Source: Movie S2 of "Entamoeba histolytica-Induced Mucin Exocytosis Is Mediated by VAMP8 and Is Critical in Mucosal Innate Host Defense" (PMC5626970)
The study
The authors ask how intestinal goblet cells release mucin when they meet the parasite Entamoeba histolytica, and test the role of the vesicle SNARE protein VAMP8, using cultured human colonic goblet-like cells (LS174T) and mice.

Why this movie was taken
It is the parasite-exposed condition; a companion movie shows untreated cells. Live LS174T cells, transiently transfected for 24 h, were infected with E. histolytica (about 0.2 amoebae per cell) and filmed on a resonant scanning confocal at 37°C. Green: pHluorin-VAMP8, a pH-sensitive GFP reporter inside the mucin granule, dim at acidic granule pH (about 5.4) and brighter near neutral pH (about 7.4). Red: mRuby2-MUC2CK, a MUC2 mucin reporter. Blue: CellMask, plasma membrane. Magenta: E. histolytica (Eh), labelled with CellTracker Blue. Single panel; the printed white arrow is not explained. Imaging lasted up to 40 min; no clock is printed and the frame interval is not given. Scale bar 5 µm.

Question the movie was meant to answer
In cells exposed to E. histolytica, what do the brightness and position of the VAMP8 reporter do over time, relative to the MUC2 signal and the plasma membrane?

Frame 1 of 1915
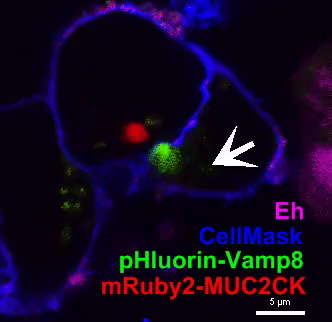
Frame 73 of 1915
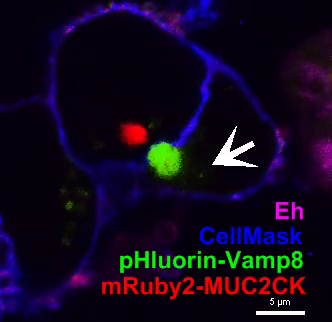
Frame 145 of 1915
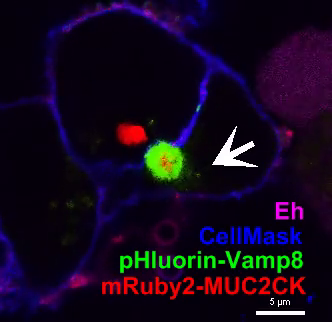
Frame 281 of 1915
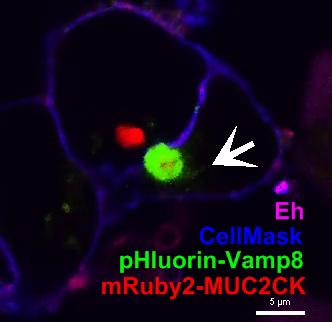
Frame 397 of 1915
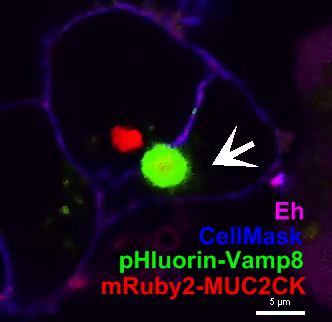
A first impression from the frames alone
The VAMP8 compartment may be a sealed, microvillus-lined lumen between cells instead of a granule. Seen: the CellMask line of the shared membrane runs to the top of the VAMP8 body and stops there in every sampled frame, while the body's section grows from about 3 to 8 µm. The attachment is never lost, and no CellMask line is seen crossing the body or clearly passing around it. The VAMP8 shell is over 1 µm thick with a ragged outer edge, it encloses MUC2, and it is bright from the start and never flattens. Established: polarized gut epithelial cells can enclose apical lumens, microvilli are roughly micrometre-long, and VAMP8 acts in apical exocytosis. Inference: a brush border seen in section would explain the thick shell, the lasting near-neutral reporter, the enclosed mucin and the missing CellMask if tight junctions exclude dye. A section moving from the lumen's cap to its middle would also turn a disc into a ring. This would change the reading from one stalled granule to accumulated delivery into a hidden apical space.

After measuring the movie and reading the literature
VAMP8 body sits between two membrane ends
In one pair of cells, a large mucin body ringed by VAMP8 stays attached to the boundary between the cells, but early on stained membrane clearly runs around one side of it, so a sealed space shared by the two cells is possible but not shown.

This is one VAMP8 body in one cell pair; no marker of junctions, actin or microvilli, no z-stack and no acid test was available, so the lumen idea cannot be decided.

Seen: the body is tied to the cell-cell boundary. The shared membrane meets its top, with the highest blue just outside the rim in 12 of 12 windows, although the margin is tiny late, and a second CellMask line meets its left side. The body therefore lies between two membrane ends. Its section grows from about 2.5 to 7 µm and changes from disc to ring around MUC2.

Against the finding: the claim that no stained membrane passes around the body fails. In 12 of 12 windows of frames 1-336 a CellMask arc joins the two ends round the upper-left rim, 43-103 grey levels above the opposite rim. This places the sectioned body on the smaller cell's side of the membrane (inference).

The arc then weakens, from 0.53 of the shared membrane's brightness to 0.26 at frame 337 and 0.15-0.20 at 421-533. Part of that fall occurs while the body's size is constant. Artificial arcs at half membrane brightness were recovered at frames 481, 721 and 961, so the weakening is real there. However, a residue mostly 0.2-0.45 of the left line remains to frame 701, so absence is not proven, and late frames cannot test it. Dye-excluding junctions, a change of section or faster local bleaching could each cause it; none is tested.

A correction to my first draft: I had said the other cell's MUC2 body grows in the same steps. With a bleach-corrected threshold this holds in 1 of 3 growth phases (frames 350-700, r 0.58-0.63, null 99th percentile at most 0.29); frames 1-350 and 700-1000 are not shared. A moving optical section therefore remains plausible for part of the growth, not all of it.

Wall thickness does not show microvilli, because the display is saturated and the apparent wall thins to 1.2 µm. The only other movie, one untreated cell, has no such body, which cannot test cause.

The paper describes the organizing centre, its growth, membrane contact and a supposed theca structure, without a lumen in the passages read; Fig. 1D plots a stepped rise. The nearest opened paper reports an actin-rich casing around VAMP8 and mucin in LS174T, called the theca, which would suit theca, apical vacuole or lumen. Lateral fusion of microvillus-rich vacuoles is known in MDCK. I favour a compartment in the smaller cell (55%); a lumen throughout stands at 25%. Including a vacuole that opens into a lumen, I put the novel case at 27%, discounted because both rest on one body.

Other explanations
(a) Intercellular lumen throughout, dye excluded by junctions (about 25%). For: two membrane ends, weak arc in middle frames where a half-brightness arc was recoverable, MUC2 inside. The early arc could be lateral membrane over the lumen's cap. Against: one-sided arc in 12 of 12 early windows and its residue. Wall thickness is blurred and saturated, no evidence for microvilli.
(b) Apical vacuole in the smaller cell that fuses with the lateral membrane and opens into a lumen (about 8%). For: arc present, then weakened, partly at constant size. Against: gradual, no pore or flattening seen.
(c) Real swelling of a granule compartment by compound exocytosis, the authors' view (about 12%; overlaps physically with the best reading, but here as the full account of growth). For: 2 of 3 growth phases are not shared by the other body. Against: phase 350-700 is shared.
(d) Blue hidden by compression or saturation: injected arcs argue against it at frames 481-961; open later.

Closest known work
Nearest: PMC6754373 (passages opened): VAMP8 and mucin in LS174T often encased in an actin-rich structure, 'likely the goblet cell theca'. Same line and protein; no lumen claim in what I read; its supplementary image was not seen. Left as new: only the position between two membrane ends and the fading one-sided arc, in one body.
PMC5626970 (source, passages opened): same body, read as organizing centre or compound exocytosis.
PMC13547361 (passages opened): microvillus-rich vacuoles fuse laterally to form lumens in MDCK, similar vacuoles in Caco-2 after calcium depletion; junctions separate stained lateral from unlabelled apical membrane in EM. Different cells; VAMP8-MUC2 not found in the passages.
PMC5974425 (passages opened): Ls174T:W4 makes a brush border without junctions, but only after induced LKB1 activation.
PMC8329733 (abstract only): lumina shared between hepatocytes.
PMC5722646 (opened): commentary, no lumen.

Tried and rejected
Symmetric edge artefact for the early arc (opposite rim 14-21 against 60-118). Fixed-threshold red-body growth correlation of 0.68: withdrawn, over frames 1-1200 it falls to 0.21-0.25, below the null 99th percentile, with bleach-corrected thresholds. Blue fully hidden by green in mid-movie (injection). Spliced or frozen frames: none seen. Rigid drift by phase correlation near 0 is unreliable, probably because fixed graphics lie in its field. The 'right outer' outline trace was discarded because it follows the printed arrow; the left outline moves about 29 px. Wall thickness as evidence of microvilli: not usable.

